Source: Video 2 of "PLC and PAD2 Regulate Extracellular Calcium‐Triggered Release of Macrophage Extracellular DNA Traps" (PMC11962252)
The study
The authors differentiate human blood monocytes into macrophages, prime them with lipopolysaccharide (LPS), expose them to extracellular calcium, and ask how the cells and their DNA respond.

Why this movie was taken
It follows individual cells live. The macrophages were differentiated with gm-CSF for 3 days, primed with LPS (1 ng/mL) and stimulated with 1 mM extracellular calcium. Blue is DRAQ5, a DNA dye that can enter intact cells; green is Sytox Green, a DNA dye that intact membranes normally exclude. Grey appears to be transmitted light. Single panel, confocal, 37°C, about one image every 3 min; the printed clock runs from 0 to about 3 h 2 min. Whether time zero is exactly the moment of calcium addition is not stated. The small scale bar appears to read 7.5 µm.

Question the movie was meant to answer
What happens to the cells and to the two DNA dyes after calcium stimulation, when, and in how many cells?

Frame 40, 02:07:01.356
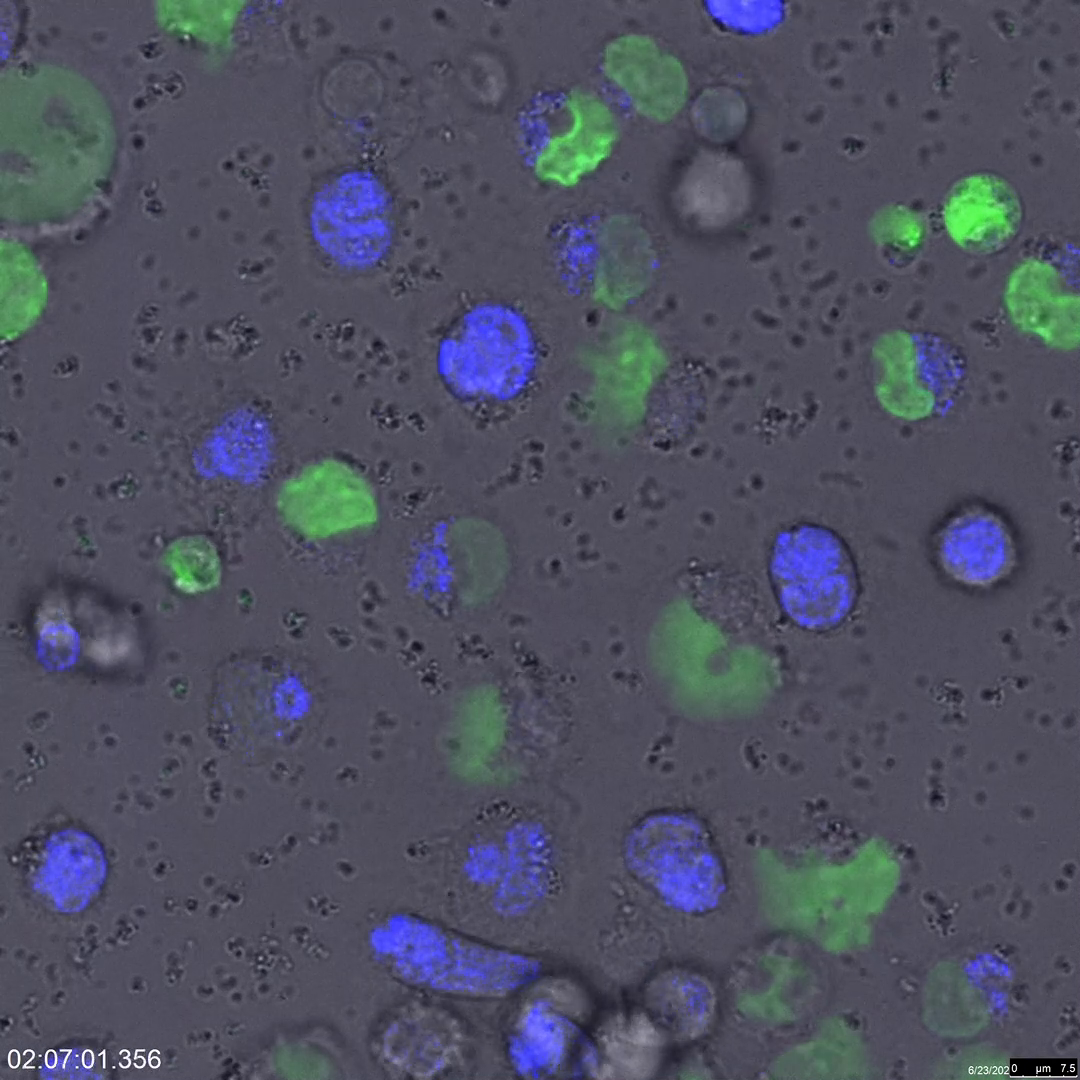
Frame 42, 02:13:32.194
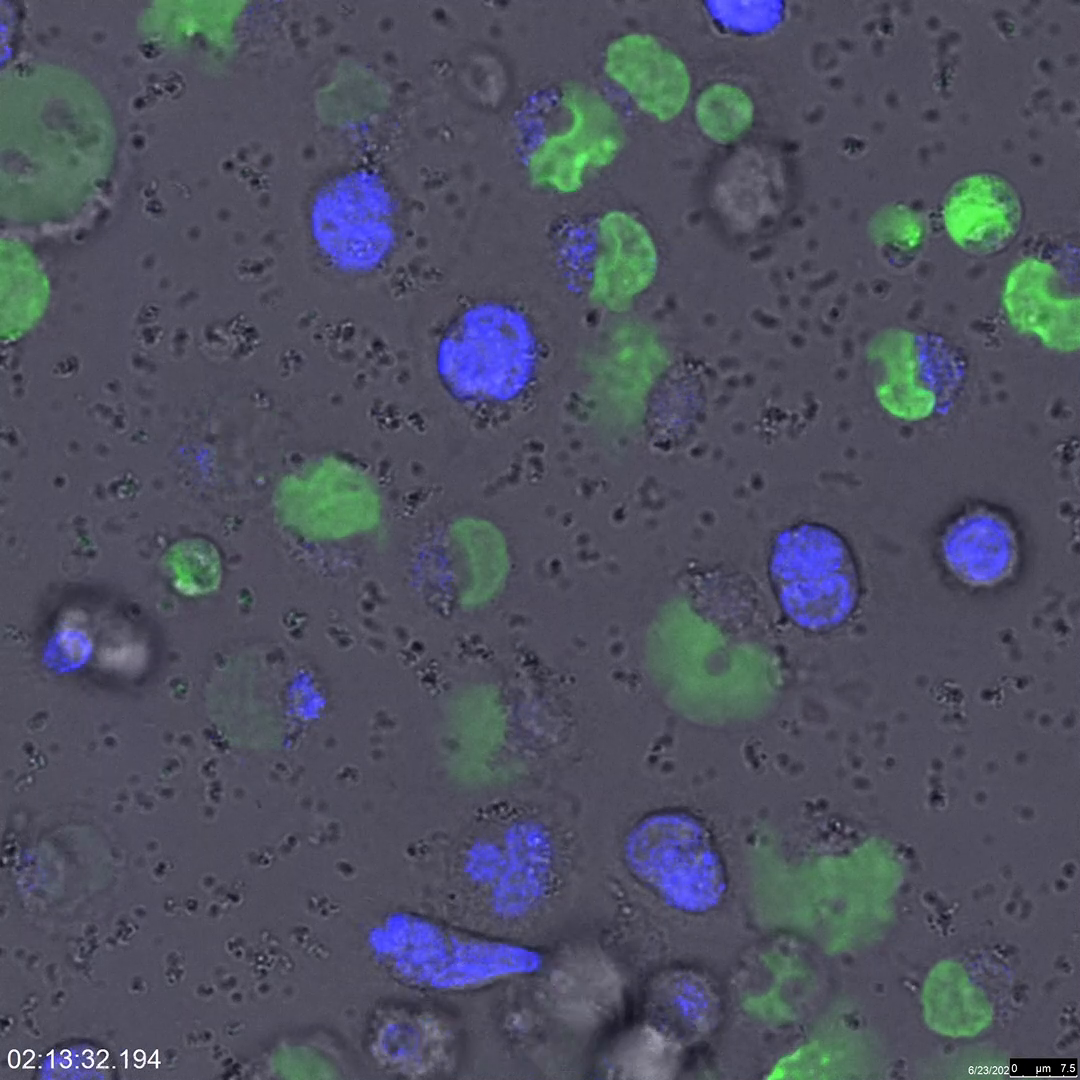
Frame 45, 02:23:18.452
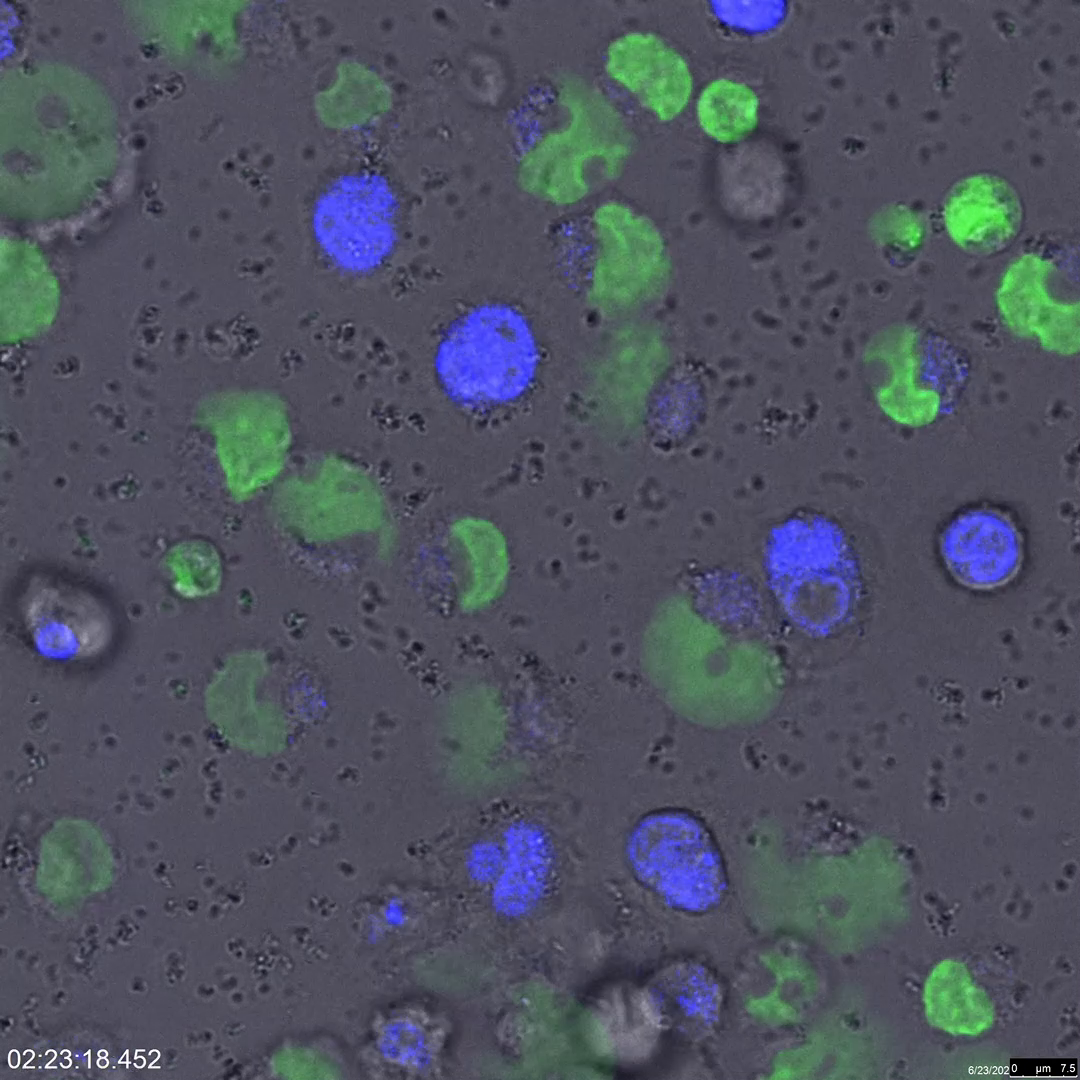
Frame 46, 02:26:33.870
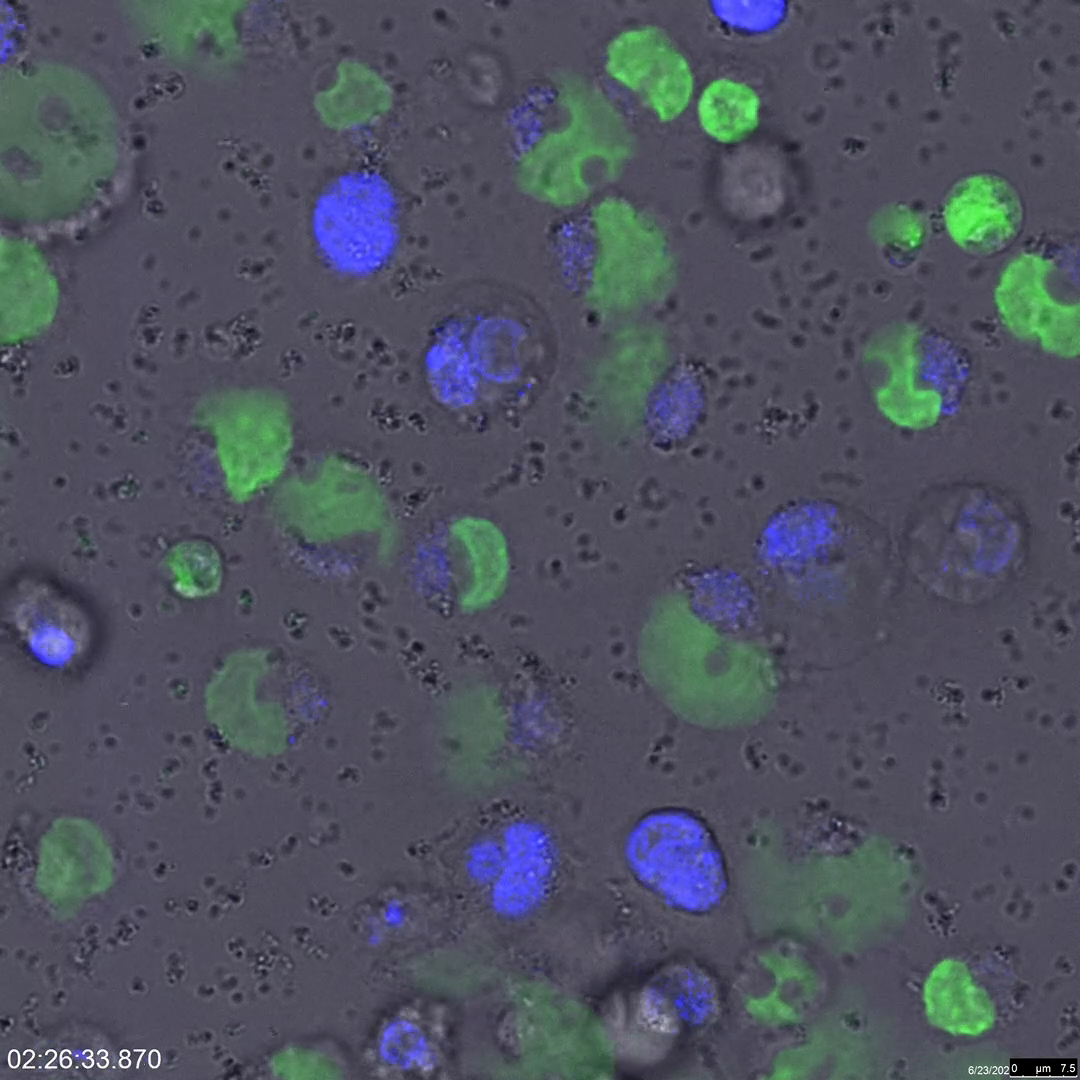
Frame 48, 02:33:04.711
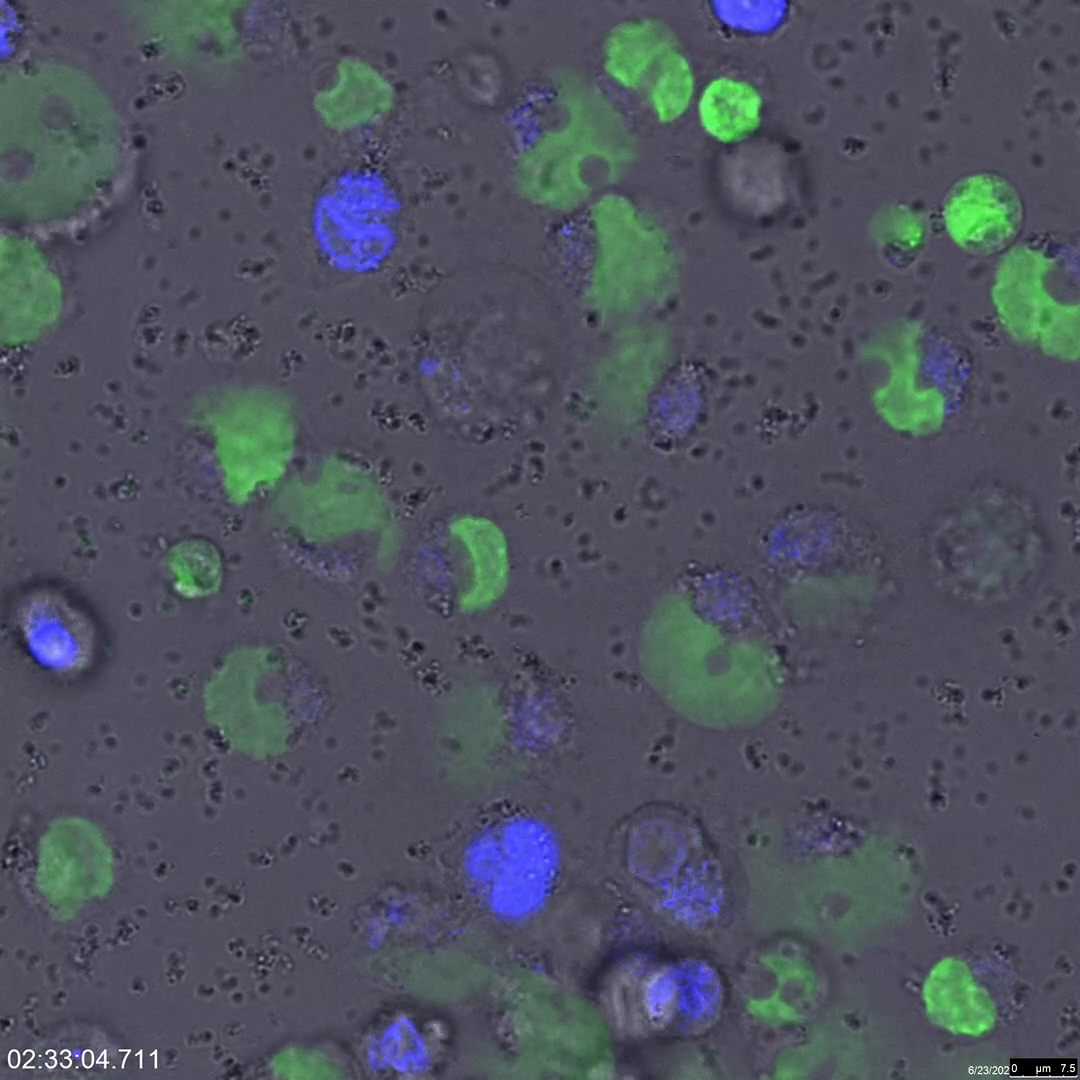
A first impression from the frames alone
A dying nucleus first narrows into a sharp bright crescent, then relaxes and spreads again. Seen: the nuclear half is a broad, faint, smooth disc at first Sytox entry (frame 40), becomes a narrower, bright, sharp-edged crescent by frames 41-46, then bulges, blurs and widens by frames 49-57. The lower-left-central nucleus follows a similar course (faint disc, crescent, broad haze). In the left neighbour above the clump, a crescent-shaped nuclear outline is visible in transmitted light at frame 50, before clear Sytox, so dye binding alone is unlikely to create the shape. Inference: chromatin may first condense as external cations enter, then decondense by histone cleavage, citrullination or envelope failure. A two-phase course could reconcile pyroptosis-like condensation with trap-like spreading in one cell; the notes treat crescents and spreading mostly as separate outcomes.

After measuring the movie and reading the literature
Some dying macrophage nuclei hold shape, then spread
In 6 of 16 dying macrophages, the nucleus took up a death dye at roughly constant size for about 6 to 26 minutes before its DNA spread outward, while the reported narrowing followed by spreading was measured in only 2 of the 16 and was small in the named cell.

The tests that would settle this could not be run: these live movies have no z-stack, lamin or histone label. Nuclear volume and envelope failure are therefore untested, and everything below concerns area in one plane.

The first reader proposed that a nucleus condenses into a crescent and later decondenses. Counting 16 nuclei, only 2 narrow and then spread (the named cell and the upper right cell), and at most 4 narrow by more than 5%. Condensation as a general first phase is not supported.

In the named cell the dent is already there when Sytox becomes measurable. Half-maximum area falls 10% while signal rises fourfold; the outer edge does not retreat before frame 48. The concavity darkens only relative to the crescent and brightens in absolute terms. A dimmed late frame reproduces the quarter-maximum area, but leaves 8% of the half-maximum area unexplained. The second named cell expands from the start. The left neighbour's outline precedes clear Sytox, but does not visibly contract.

Spreading is clear. The named cell bulges at frames 48 to 49, loses edge sharpness and grows 79%. Its summed signal rises 12% in that interval, then stays nearly flat. Registration and one static corpse argue against drift or a field-wide focus jump. Against a purely private event, the lower-left-central cell jumps in the same interval.

In 6 of 16 nuclei, area is steady for at least three frames and then grows at least 1.5-fold; 3 spread without a plateau, and 7 do not reach that growth by the end. These categories were set after seeing the data. For the 6, I read this as leak first, boundary loss later. Seen: the delay. Inferred: envelope failure and swelling. Not tested: citrullination, proteases, cations.

In the punicalagin movie 1 of 2 measured nuclei narrows from about 4200 to 2500 px and regains 4100, while the other only expands. The baseline before leak is unstable, and DRAQ5 brightening confounds the regrowth.

The source paper reports decondensation before trap release; Figure 1D shows stills only. Figures 2-6 were not opened. The nearest opened paper, PMC8732379, already reports swelling, mild shrinkage with leak, then trap release in THP-1 cells; PMC6294780 reports condensation with Sytox entry in pyroptosis. What is left is the range of delays in one calcium-stimulated field: a new case of a known kind, of modest interest.

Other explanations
1) Dye loading and thresholding sharpen an existing dent (0.45 for the narrowing in A). For: absolute concave signal rises; quarter-max control matches. Against: half-max area is 8% above the dimmed control; nucleus D narrows with DRAQ5 already present. 
2) Mild true condensation at membrane leak, as in pyroptosis (0.4 for A, 6 and D). For: published precedent, 18% in cell 6. Against: at most 4 of 16 narrow by >5%; B, 2, 3, 8, 9, 11 and 13 do not narrow. 
3) Tilt, flattening or per-cell focus change (0.3 as a contributor). For: single plane; collapsing cells. Against: lateral registration and one stable corpse argue only against a field-wide jump. 
4) A shared disturbance at frame 48->49 (0.15 for the abruptness in A and B). For: both jump then. Against: corpse steady; the other spreading cells lose their edges at other frames. 
5) Citrullination, histone cleavage or cation effects: untested in these movies.

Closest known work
Nearest, opened: PMC8732379, THP-1 macrophages given eCIRP: initial nuclear swelling, mild shrinkage, leakage with SYTOX Orange entry, then MET release, with two-stage area plotted. Same: mild shrinkage and leak before spreading. Differs: cell type, stimulus, 15-min frames. Left as new: only the cell-by-cell spread of courses at 3-min frames in calcium-stimulated human macrophages (6 plateau, 3 immediate, 7 not spread, of 16). PMC6294780 (opened): mouse macrophage nuclei round and condense with Sytox entry in pyroptosis; no later spreading in passages read. PMC6138659 (opened): neutrophil chromatin swells, with lamin B1 rupture, before membrane rupture; here Sytox entry comes before visible spreading. PMC12308322 (opened): lamin B release in LPS-induced METs of RAW264.7 cells. PMC3694102 (not opened; listing): divalent cations among modulators of chromatin compaction in HeLa nuclei. PMC7132277: not available.

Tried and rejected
Field-wide drift or focus jump at 48->49: not supported by registration and one corpse, but a shared disturbance is not excluded because A and B jump together. Identical consecutive frames: none; frame 58 blank. Broad disc at frame 40: mostly low signal with blocky compression. B as a second narrowing cell: rejected. Apparent shrinkage of 31-48% in 5, 6 and 12 at first frames, and of 30% in 10: mask failure or merging. DRAQ5 area before leak: unusable in general, as blue saturates and stains cytoplasm; in cell 10 the DRAQ5 ring (41) looks smaller than the Sytox nucleus (43), the opposite of contraction. Cell 7's later halving is a mask split, not shrinkage. My first draft grouped cell 11 with the delayed spreaders; it grows only 1.29-fold and is removed.

